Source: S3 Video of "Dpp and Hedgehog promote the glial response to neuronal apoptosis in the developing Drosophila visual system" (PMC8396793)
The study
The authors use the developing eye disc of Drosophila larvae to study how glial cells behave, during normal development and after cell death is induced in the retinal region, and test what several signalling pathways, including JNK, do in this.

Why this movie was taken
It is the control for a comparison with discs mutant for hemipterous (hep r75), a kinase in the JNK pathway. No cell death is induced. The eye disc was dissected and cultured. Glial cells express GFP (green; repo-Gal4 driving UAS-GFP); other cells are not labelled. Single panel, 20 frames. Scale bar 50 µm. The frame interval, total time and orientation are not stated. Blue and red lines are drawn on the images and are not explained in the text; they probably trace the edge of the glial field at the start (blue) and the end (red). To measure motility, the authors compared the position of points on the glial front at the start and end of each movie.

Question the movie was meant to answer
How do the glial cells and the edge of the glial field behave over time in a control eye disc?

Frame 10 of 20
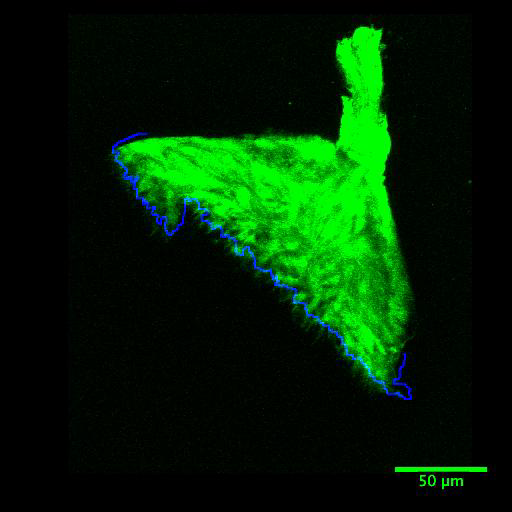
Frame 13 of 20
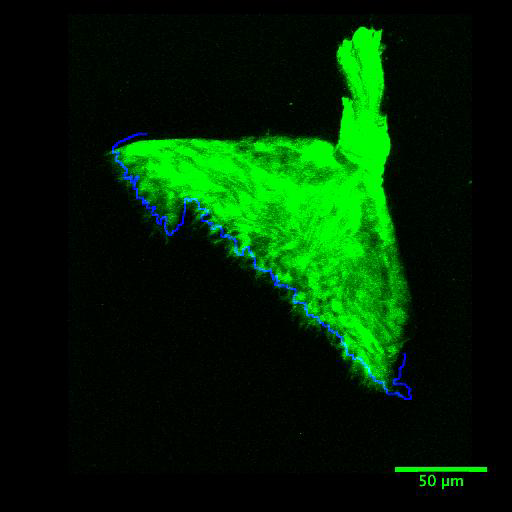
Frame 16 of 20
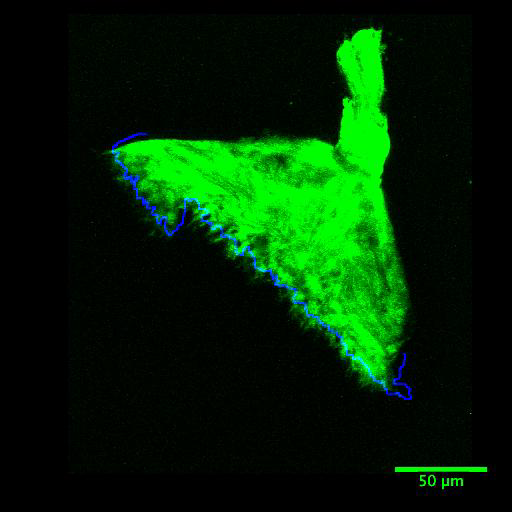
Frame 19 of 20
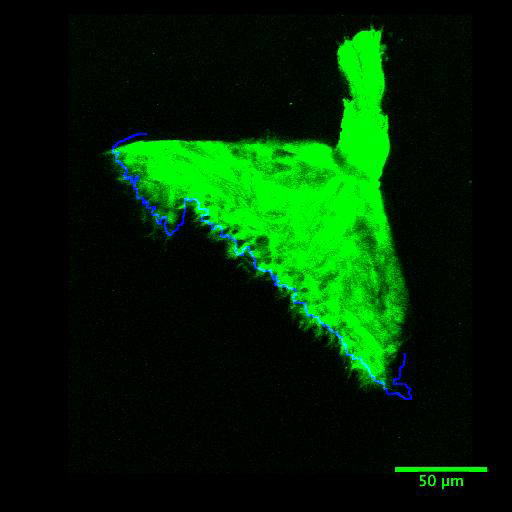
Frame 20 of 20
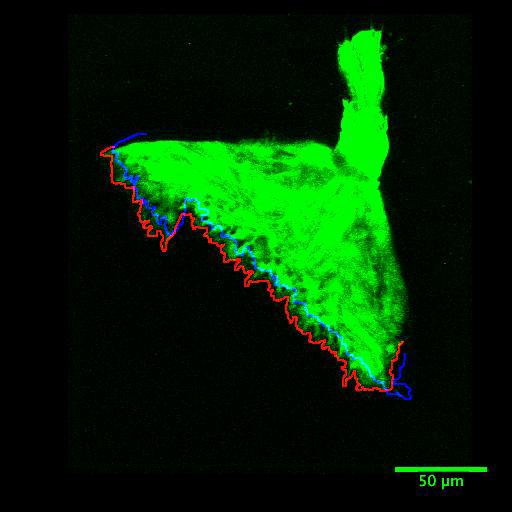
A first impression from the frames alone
The leading glia develop a perforated lattice of small, fairly evenly spaced unlabelled holes. Seen: the band behind the tips starts as mixed streaks and dim patches. From about frame 10-13 it becomes bright strands around dark holes roughly 2-3 µm wide and about 5 µm apart, which sharpen and multiply through frame 19. Known: each ommatidium sends a bundle of photoreceptor axons to the basal surface where glia spread, and the clusters form a regular array. Inference: leading glia may be closing around axon bundles or basal photoreceptor structures, so the retina's periodic pattern is printed onto the glial sheet. This would be front maturation without much advance. Alternatives are gaps between processes, vacuoles or nuclei that exclude GFP, and a focus change that reveals existing holes.

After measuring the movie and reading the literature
Dark holes appear behind the glial front
In one cultured fly eye disc, small unlabelled holes about 3 µm wide become more numerous just behind the leading edge of the glial cells (6 detected in the first frame, 37 near the end), but they do not form a clear regular lattice and the movie cannot show what they are.

What the holes are is untested. The movie labels only glia, has no depth data, and the one available test of the retinal-pattern idea, spacing, came out against it.

What is seen is narrower. In this one control disc, the band behind the glial front begins as mixed streaks and dim patches and ends as bright strands around small rounded dark spots. An enclosed-minimum detector finds 6 in frame 1, 21 in frame 10 and 37 in frame 19, while the band grows by only about a tenth. Brightening frame 1 by 30% adds none, and many lie off the drawn blue line. They are about 3 µm across and about 10 µm behind the edge. They build up gradually from frame 3 or so. Persistence is moderate: 13 of 37 link back five frames.

Lattice is too strong a word. Mean spacing is 6.4-7.9 µm and its spread matches random placement in three of four late frames; only frame 19 is more regular. Autocorrelation shows no stable repeat. Other measurements also urge caution: fine contrast of the band rises slightly by frames 6-7 and then stays flat, and the rise in contrast at tracked sites appears equally in the hep movie, so much of it may be selection.

The likeliest reading is glial processes thickening around unlabelled tissue such as axon bundles or basal cell feet. Glia at the anterior front are already known to become wrapping glia there, including in cultured discs (PMC5042436), and the authors say so in their reply to reviewers. TEM places axon fascicles directly above the basal glia (PMC6107658).

Two rivals remain serious. The front edge sharpens by half while the right edge hardly changes, so a local change of depth could reveal existing gaps. And the paper's control movie of wrapping glia shows ring-like bodies of similar size late in culture, suggesting vacuoles, although the count there does not rise and the S3 holes have almost no rim.

By eye the hep r75 movie also shows holes late at its right front and a few at frame 1, but its count shows no comparable rise (30 to 43, contaminated by streaks). I make no genotype claim.

The passages read do not mention the holes, yet S11 Fig shows dark gaps at the front in both genotypes. This is a real but modest texture change in one disc, most likely of a known kind, with its cause unresolved. An axon marker and whole z stacks would settle it.

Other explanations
(1) Depth, tilt or projection change revealing existing gaps, about 25%. For: front-edge gradient rises by half and top edge by about a fifth, signal brightens, fine contrast rises only early; part of the hep front disappears and returns between frames 4 and 12. Against: right edge is flat, drift is small, holes appear one by one. Needs z data; cannot be run. 
(2) Vacuoles or phagosomes in glia, from culture or light stress or engulfment, about 20%. For: control S2 shows dark round bodies with GFP rims of similar size late in culture, some bulging from the tissue margin; in hep some bright cell bodies have a dark centre at frame 20. Against: S2 count does not rise (17 to 10); S1 has few; the mean radial profile around S3 holes has almost no rim (178 at about 3.9 µm against 170 at 6 µm), though saturation weakens this. Needs a membrane or lysosome marker; cannot be run. 
(3) Random gaps between crossing processes, not tied to retina, about 12%. For: random-like spacing in 3 of 4 late frames. Against: f19 regularity and rounded shapes. 
(4) Display saturation, drawn line or codec as the main cause, about 3%: gain test adds none, holes lie off the line. Nuclei excluding GFP are unlikely, as bright cell bodies are seen in S4.

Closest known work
Nearest, opened (passages): PMC5042436, live imaging of cultured eye discs; wrapping glia differentiate in place at the anterior front, consistent with axon contact. Same tissue, place and process; the passages follow nuclei, not holes in the glial layer. What is left as new is only the time course of roughly 3 µm unlabelled holes behind the front, cause unknown. PMC6107658 (opened, passages): wrapping glia membrane wraps photoreceptor axons; TEM places fascicles and young axons just above the basal glia; its 'holes' are in the lamina. PMC8722191 (opened): axon and glial membrane exit; retrieved passages do not describe holes. PMC5360344 (opened, passages): glial membranes in control and dMyc knockdown; no holes described in the passages. PMC7595039 and PMC5442652 (not opened, abstracts only): glial lineage and ensheathment. The search covers open papers only; older eye-glia papers were not reachable.

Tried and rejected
Regular ommatidial lattice: random-like in 3 of 4 late frames, no stable autocorrelation repeat. Saturation as the cause: gain x1.3 on f1 adds no holes. Blue line as the cause: holes lie off it. Vacuole rims: almost no mean rim in S3. Control-hep comparison of counts: detector contaminated by streaks in hep, no genotype claim. Tracked contrast as proof of new holes: same rise in hep without a comparable count rise, so weak. A check returned nothing and was rerun as 37.

